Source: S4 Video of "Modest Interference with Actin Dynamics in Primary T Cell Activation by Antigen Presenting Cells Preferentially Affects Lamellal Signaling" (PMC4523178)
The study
The authors image primary mouse 5C.C7 CD4+ T cells meeting antigen-presenting cells (CH27 B cell lymphoma cells loaded with 10 μM MCC agonist peptide), and test how mild interference with actin affects where signaling proteins sit and how active they are.

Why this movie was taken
It is one of a set of representative interactions, each with a different tagged protein, in the presence of 40 nM Jasplakinolide, a drug that acts on F-actin. Here the T cell expresses the signaling protein Themis fused to GFP. The caption describes DIC on top and, below, a top-down maximum projection of the 3D GFP fluorescence in false colour (blue low, red high). The two frames we checked appear to show only grey DIC, so it is unsure whether the fluorescence panel is in this file. Frames are 20 s apart (31 frames, about 10 min), at 37°C. No scale bar or clock is visible in those frames.

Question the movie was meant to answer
Under the drug, how do the two cells interact, and where is Themis-GFP in the T cell over time?

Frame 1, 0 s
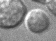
A CD4+ T cell is at the very edge of, or just starting, an encounter with an antigen-presenting B cell. The smaller, round cell is probably the 5C.C7 T cell, and the larger, granular neighbour is probably the CH27 cell, which displays MCC peptide on MHC class II.

In such couples, T cell receptor engagement is known to activate Lck and ZAP-70, which phosphorylate the scaffold LAT. Themis, bound to the adaptor Grb2, is brought to LAT and tunes signaling there, partly through the phosphatase SHP-1. Actin polymerization meanwhile spreads the T cell over its partner, and actin turnover and flow help gather signaling proteins at the interface. Jasplakinolide stabilizes filaments and slows their turnover, so this low dose asks whether the T cell can still build that interface and position Themis there when actin is less dynamic.

At this moment the T cell remains nearly spherical, with no visible lamella, uropod or flattened face. Its membrane lies against or very near the B cell along a short arc, where DIC edge shading hides whether they truly touch. A broad synapse has therefore not formed. This frame carries only DIC, so Themis-GFP's location cannot be judged.

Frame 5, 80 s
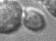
The T cell switches from merely sitting beside the B cell to actively engaging it, and the switch is abrupt. It stays nearly round and in place through 40 s. At 60 s its smooth margin is interrupted by a small notch on the side facing the B cell. By 80 s its whole body has moved toward the B cell, the outer flank by about a sixth of its diameter, and the facing side has broadened and straightened into a wedge. The B cell's near edge is flatter and has yielded slightly in the same direction, while a neighbouring third cell hardly moves, so stage drift does not explain the advance.

A round cell that is only drifting closer should not reshape locally like this within 20 s. The likely cause is a burst of cortical actin assembly: in other T cells, TCR signaling through Vav1 and Rac1 recruits WAVE2, which activates Arp2/3 [PMC12185546]. If so, 40 nM jasplakinolide leaves enough dynamic actin to start spreading.

The bright spot between the cells may be a protrusion or a fluid pocket, so the interface is probably not yet uniformly sealed. A focus shift could exaggerate the change. Themis-GFP remains unseen.

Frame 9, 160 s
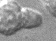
The T cell completes its advance and turns a partial contact into a broad interface. By 100 s its outer flank has come a total of about a third of a cell diameter toward the partner since 60 s, then it holds that position to 160 s, so the move is a brief closing step followed by settling in place. Its facing side is flat by 100 s and most of the bright gap between the cells has closed, although a bright spot persists at the upper end of the contact, so that end may not be sealed. At 120 s its base flares along the partner and the lower margins of the two cells meet. It is smoother at 140 s, and by 160 s it tapers away from the contact, with the boundary hard to trace.

Actin-driven spreading probably brings the membranes together, while LFA-1 binding ICAM-1 would hold them; in other T cells, TCR signaling activates both. The reshaping suggests the cortex can still remodel, so 40 nM jasplakinolide has not blocked coupling, though without an untreated couple its speed cannot be judged.

The B cell's contour also becomes lobed, perhaps from T cell pushing, its own cortical activity or overlap in depth. The DIC still cannot show whether Themis has reached this interface.

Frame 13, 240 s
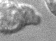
The T cell now polarizes along the axis of contact, spreading a broad front over the B cell while its far end draws into a narrow, uropod-like knob. A bright cleft still splits the upper half of the interface at 180 s. It is gone by 200 s, when the T cell is wedge-shaped, its upper margin meets the B cell's, and the knob is first set off by a slight constriction. By 220 s the T cell bulges into a shoulder beside the B cell, and at 240 s a waist still separates the distal knob, which has therefore lasted at least 40 s. The outer flank stays in place throughout, so the T cell changes shape without pulling away. The B cell's lobed outline smooths, so that deformation was transient.

Branched actin probably drives the front, while myosin II may contract the rear; in other T cells these activities segregate this way. Such reshaping suggests 40 nM jasplakinolide leaves considerable cortical remodelling possible. The dark line within the T cell region could be the interface seen obliquely, overlap in depth or a nuclear edge, so contact area remains uncertain. Themis-GFP is still not visible.

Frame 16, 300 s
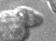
The T cell keeps its grip while the couple rearranges around the contact. By 260 s its distal knob, present since 200 s, has largely merged into a tapering rear, which is smooth by 280 s, so it did not mature into a lasting uropod. The boundary with the B cell becomes traceable at 260-280 s, and a pale round body, probably the nucleus, lies behind it. The dark line at 240 s may therefore have been a nuclear edge.

Between 280 and 300 s the B cell abruptly shifts, by about a quarter of its diameter, mainly across the axis of contact, leaving the T cell attached at its shoulder. The T cell's upper margin now runs on over the B cell's upper surface, so the T cell looks longer. The T cell's flank and a nearby third cell barely move, which argues against stage drift. The B cell may have rolled or reshaped its own cortex, the T cell may have pulled it, or fluid movement may have pushed a loosely attached cell; DIC cannot separate these. Adhesion, probably LFA-1 to ICAM-1, evidently withstands the movement, so 40 nM jasplakinolide permits a durable couple. Themis-GFP remains unseen.

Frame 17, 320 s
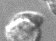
The B cell slides across the T cell and covers much of it, so that only a crescent of the T cell stays exposed around the B cell's crown: in 20 s the couple goes from side-by-side to largely overlapped. The B cell moves strongly toward the T cell's side, while the T cell's outer flank stays in place and its upper margin drops by about a fifth of a cell diameter. The third cell moves only slightly, so stage drift cannot explain this.

The T cell is stretched to some extent, because its exposed rim spans about a quarter more than its resting diameter, but much of that length was already present at 300 s. The crescent's thinness is partly the B cell's cover, so a true flattening cannot be claimed. Probably an attached T cell with a soft cortex was stretched as the B cell slid over or under it; in other T cells, Vav1-Rac1 signaling inactivates the ERM linkers and lowers cell rigidity, which favours stable couples [PMC12185546]. Active, Arp2/3-driven spreading could also have contributed.

The B cell's edge becomes broad and bright while the third cell keeps its contrast, so the B cell has probably shifted in height relative to the T cell. Overlap is therefore not proof of close membrane contact. Themis-GFP remains unseen.

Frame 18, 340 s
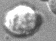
The B cell swings back across the T cell, and the T cell almost disappears as a separate body. Its shift from 280 to 320 s had carried it down and under the T cell's side; it now returns in the opposite sense by more than a third of its diameter and ends squarely over or under its partner. At 320 s the T cell still arched over the B cell's crown. By 340 s that arch is gone, the B cell's saturated bright edge fills its place, and only a dark crescent remains on the flank. The third cell barely moves, so the couple itself rearranged.

The outer edge of the crescent lies just where the T cell's flank was at 320 s, so it is probably the uncovered rim of the T cell, although shading of the B cell's own margin runs into it. The B cell's rim is now much thicker and brighter while the third cell looks unchanged, which fits a B cell that has risen or sunk relative to the T cell. No free T cell appears nearby, but that does not prove continued adhesion.

The exposed cap's loss within 20 s fits passive covering by a moving B cell better than active T cell spreading over it. Contact area and Themis-GFP cannot be judged.

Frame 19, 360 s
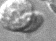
The T cell is still coupled to the B cell and comes back into view as the B cell swings away, completing a loop that returns it to roughly the side it occupied before 280 s. The T cell's outer flank stays almost where the dark crescent lay at 340 s, so that crescent probably was the T cell, and its near-disappearance reflected overlap rather than loss. The third cell moves little, so stage drift does not explain the B cell's shift.

The exposed part of the T cell is bean-shaped, but its bright upper margin runs on across the B cell's body and ends about one resting T cell diameter from the outer flank. The T cell is thus probably a nearly round body partly covered by its partner, and the stretch seen at 320 s has already gone. Integrin adhesion probably holds the pair while the B cell moves. Under 40 nM jasplakinolide the couple therefore survives this repeated displacement.

The bright spot near the contact could be a granule, membrane fold or fluid pocket. The overlap hides the true synapse area, and Themis-GFP remains unseen.

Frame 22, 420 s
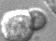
The T cell emerges from under or over the B cell as a compact, nearly round body, still coupled across a broad face. Clear notches mark both ends of the contact by 380 s, and by 400 s the exposed T cell is close to its starting size. The stretch at 320 s was therefore reversible, which favours passive deformation of a springy cortex over lasting spread, though much of the apparent change is simply uncovering. Cortical tension from actomyosin probably restores the shape, and no uropod remains. The outer flank moves outward by about a tenth of a cell diameter, so the T cell shifts slightly as it is released.

Between 400 and 420 s the B cell swings about a quarter of its diameter around the contact while the T cell stays nearly in place. Integrin adhesion probably acts as the hinge, so under 40 nM jasplakinolide the couple withstands another displacement.

By 420 s a dark band lies along the contact, in front of a pale region that is probably the T cell's nucleus. The band runs without a break into the B cell's shaded lower margin, so it is most likely the B cell's edge in DIC and cannot be read as actin or as Themis-GFP, which is still unseen.

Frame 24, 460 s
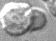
The T cell holds its place and shape while the B cell moves along it again. It changes little by 440 s, staying compact with a straight face against its partner. By 460 s the B cell has shifted by about a sixth of its diameter toward the upper end of the contact, while the T cell's outer flank has not moved. The T cell's lower margin is now exposed beside the B cell as a pointed lip, and a bright edge runs from the upper notch into the B cell's outline.

That bright edge lies about one resting T cell diameter from the outer flank, where the far side of a round T cell would be, so it is probably the T cell's hidden margin seen through or beside its partner rather than a newly spread sheet. The lip likewise sits close to that round outline. It could still be a little fresh actin-driven spreading or membrane drawn out by adhesion, but the B cell's movement alone is enough to explain it.

The T cell thus seems to have settled into a rounded state with part of its body overlapped, and the couple remains attached in 40 nM jasplakinolide. Whether TCR signaling continues cannot be seen, and Themis-GFP is still not visible.

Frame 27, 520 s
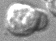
The B cell rides back over or under the T cell, and the couple becomes strongly overlapped again. By 480 s the T cell's pointed lip is gone and the two lower margins run smoothly together, so the lip at 460 s was not the start of lasting spread. Between 500 and 520 s the B cell moves bodily toward the T cell, its far and near edges advancing together by about a sixth of its diameter. The T cell's outer flank shifts much less, leaving a narrow crescent of T cell beyond the B cell's dark edge.

The bright ridge inside the B cell's outline weakens at 480 s, then returns and is long and strong at 520 s. It stays about one resting T cell diameter from the T cell's outer flank, so it is probably the hidden margin of a T cell that keeps its size, although a B cell fold is not excluded. Because the whole B cell moves, contraction of its cortex is not needed to explain the approach; rolling, T cell pulling or fluid movement could each drive it. Integrins probably maintain the attachment. Coupling in 40 nM jasplakinolide thus remains durable but mechanically restless. The narrowed crescent need not mean a smaller T cell or wider synapse, and Themis-GFP is still unseen.

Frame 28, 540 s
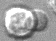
The B cell rounds up and slides along the T cell, and its near edge draws partly back, undoing about half of its advance over the T cell while the two stay coupled. The B cell's far edge hardly changes, so this is a slide with rounding rather than a full retreat. The T cell's outer flank moves little, yet more of its body is exposed, and the notch at the upper end of the contact has deepened, so the T cell appears to be uncovered rather than enlarged. The B cell's outline is now nearly circular, probably because its cortical tension has pulled the surface smooth. Its complete bright rim with a dark halo suggests that it lies out of the focal plane, which may exaggerate the rounding.

The strong ridge inside the B cell outline has shrunk to a faint oblique line. Between that line and the B cell's near rim lies a darker lens, whose far side is about one resting T cell diameter from the T cell's outer flank. The lens is therefore probably the part of the T cell still above or below its partner, though a B cell fold remains possible. Integrin adhesion probably holds the pair, so under 40 nM jasplakinolide close contact fluctuates without separation. Themis-GFP is still unseen.

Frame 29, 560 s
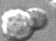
The B cell keeps backing away, but the T cell stays attached, so the couple returns to a side-by-side arrangement with much less overlap. The B cell's far edge moves outward while the T cell's outer flank stays nearly in place. The T cell's bright upper margin now reaches farther toward its partner, and its body looks wider, probably because it has been uncovered, although some stretching at the adhesion is possible.

The oblique line and adjacent lens inside the B cell have gone from beside the contact as the overlap fell. This fits a hidden T cell margin, but the B cell's interior also changes throughout, so rolling or refocusing could explain it too. The B cell's outline is slightly angular again, so its rounding at 540 s was brief.

The boundary is blurred mid-contact, where a small pale body could be a protrusion, membrane fold or trapped fluid. Integrins probably hold this junction under 40 nM jasplakinolide while cortical forces shift the B cell. Themis-GFP is still unseen.

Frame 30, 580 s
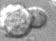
The T cell stays attached while the B cell rolls or slides along it and rounds up, leaving the couple side by side with a cleaner boundary. The T cell and the third cell share a small shift, but the B cell moves clearly farther, so drift explains only part of this.

The T cell is more compact, and its face appears to follow the B cell's convex edge between two notches. The distance between those notches changes little, so the contact has slid or pivoted without obviously narrowing. The pale body mid-contact has gone, so it was not a lasting protrusion. A rounded pale region, probably the nucleus, again lies behind a dark band, with no uropod at the far end.

The B cell's far margin has become scalloped, perhaps from ruffles or small blebs, which would fit its own cortical activity moving the pair; refocusing could exaggerate this. Adhesion, probably through integrins, thus persists in 40 nM jasplakinolide to 580 s, but without visible Themis-GFP, signaling at the contact remains unknown.

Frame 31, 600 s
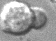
The T cell ends the movie still attached as the B cell slides or pivots across it once more, increasing their apparent overlap. The B cell moves toward the upper end of the contact and its near rim advances slightly over or under the T cell, whose outer flank stays in place, so the T cell has probably been covered rather than shrunk. The dark band now curves from one notch to the other and runs without a break into the B cell's shaded lower margin, so it is most likely the B cell's edge in DIC rather than synapse-side cytoplasm, and the slightly longer boundary is not proof of a larger synapse.

The B cell's scalloped upper margin has smoothed, so those possible blebs or ruffles were short-lived, though the change in focus may contribute.

Overall, under 40 nM jasplakinolide the T cell forms and keeps a couple for minutes, probably through integrins, while the B cell keeps shifting around it. With no visible Themis-GFP, this file cannot show whether Themis reached or stayed at the interface.

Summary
A T cell whose receptors recognise MCC peptide on a B cell uses actin to spread over it, while integrins hold the pair and LAT-based complexes, which recruit Themis with GRB2 and SHP1 [PMC4339124], signal at the interface. This mechanism comes from other work; the movie shows only the cells' shapes and positions, and their identities are inferred from size and texture.

At 0 s the T cell is round, beside or barely touching the B cell. Between 60 and 100 s it deforms and its outer flank advances by about a third of its diameter, then holds still; a broad contact forms by 100-200 s, although a cleft persists at 180 s. From 200 to 240 s it carries a knob at its rear. From 280 to 360 s the B cell makes a loop: it slides across the contact axis, moves to the T cell's side, swings back over or under the T cell, nearly hiding it at 340 s, and moves away again. The T cell is compact by 380-400 s. Overlap rises again by 520 s, falls through 560-580 s and partly returns at 600 s. The cells never visibly separate after coupling, probably because integrins hold while the B cell moves.

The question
The movie answers the question only in part. Under 40 nM jasplakinolide, the T cell engages the B cell at about 80-100 s and appears to stay coupled until 600 s. The 0, 80, 100 and 200 s frames show coupling developing, and those at 300, 360, 540 and 600 s show it persisting through repeated rearrangement. The 340 s frame is ambiguous because the T cell is mostly hidden.

Themis-GFP's location is not answered at all: all 31 frames are DIC, with no fluorescence panel. The dark band at the contact is continuous with the B cell's shaded edge and cannot be read as protein. True synapse area is also uncertain because the cells overlap. Without an untreated couple, neither the speed of coupling nor its restlessness can be attributed to the drug.

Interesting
1. The B cell moves repeatedly, by up to a third of its diameter or more in 20 s, around a T cell whose outer flank stays nearly in place. From 320 s its rim becomes broad and bright while a neighbouring cell looks unchanged, so it probably also shifts in height. I am confident of the relative motion but unsure what drives it: either cell's cortex, or fluid movement, since another cell crosses the field's corner early on. Labelling each membrane, tracking in 3D and inhibiting myosin II in one partner at a time would test this.

2. The T cell looks like a thin cap at 320 s and compact by 380-400 s, but much of this is cover by the B cell. Its rim spans only about a quarter more than its resting diameter at 320 s. The bright ridge inside the B cell at 360 and 460-520 s and the lens at 540 s fit the hidden margin of a T cell that has kept its original size. A modest, reversible stretch of a soft cortex is likely. Volumetric membrane imaging, with micropipette measurements of cortical tension with and without the drug, would help.

3. The T cell's rear knob lasts at least 40 s and is gone by 280 s, so polarity may be unstable in this cell. My confidence is low, since it could be a passing constriction. The drug alone does not forbid a tail: in the SLP-76-GFP movie from the same study (S2), under the same dose, the T cell keeps a long tail before and after coupling. Imaging uropod markers and the centrosome in treated and untreated couples would show whether polarity is altered.

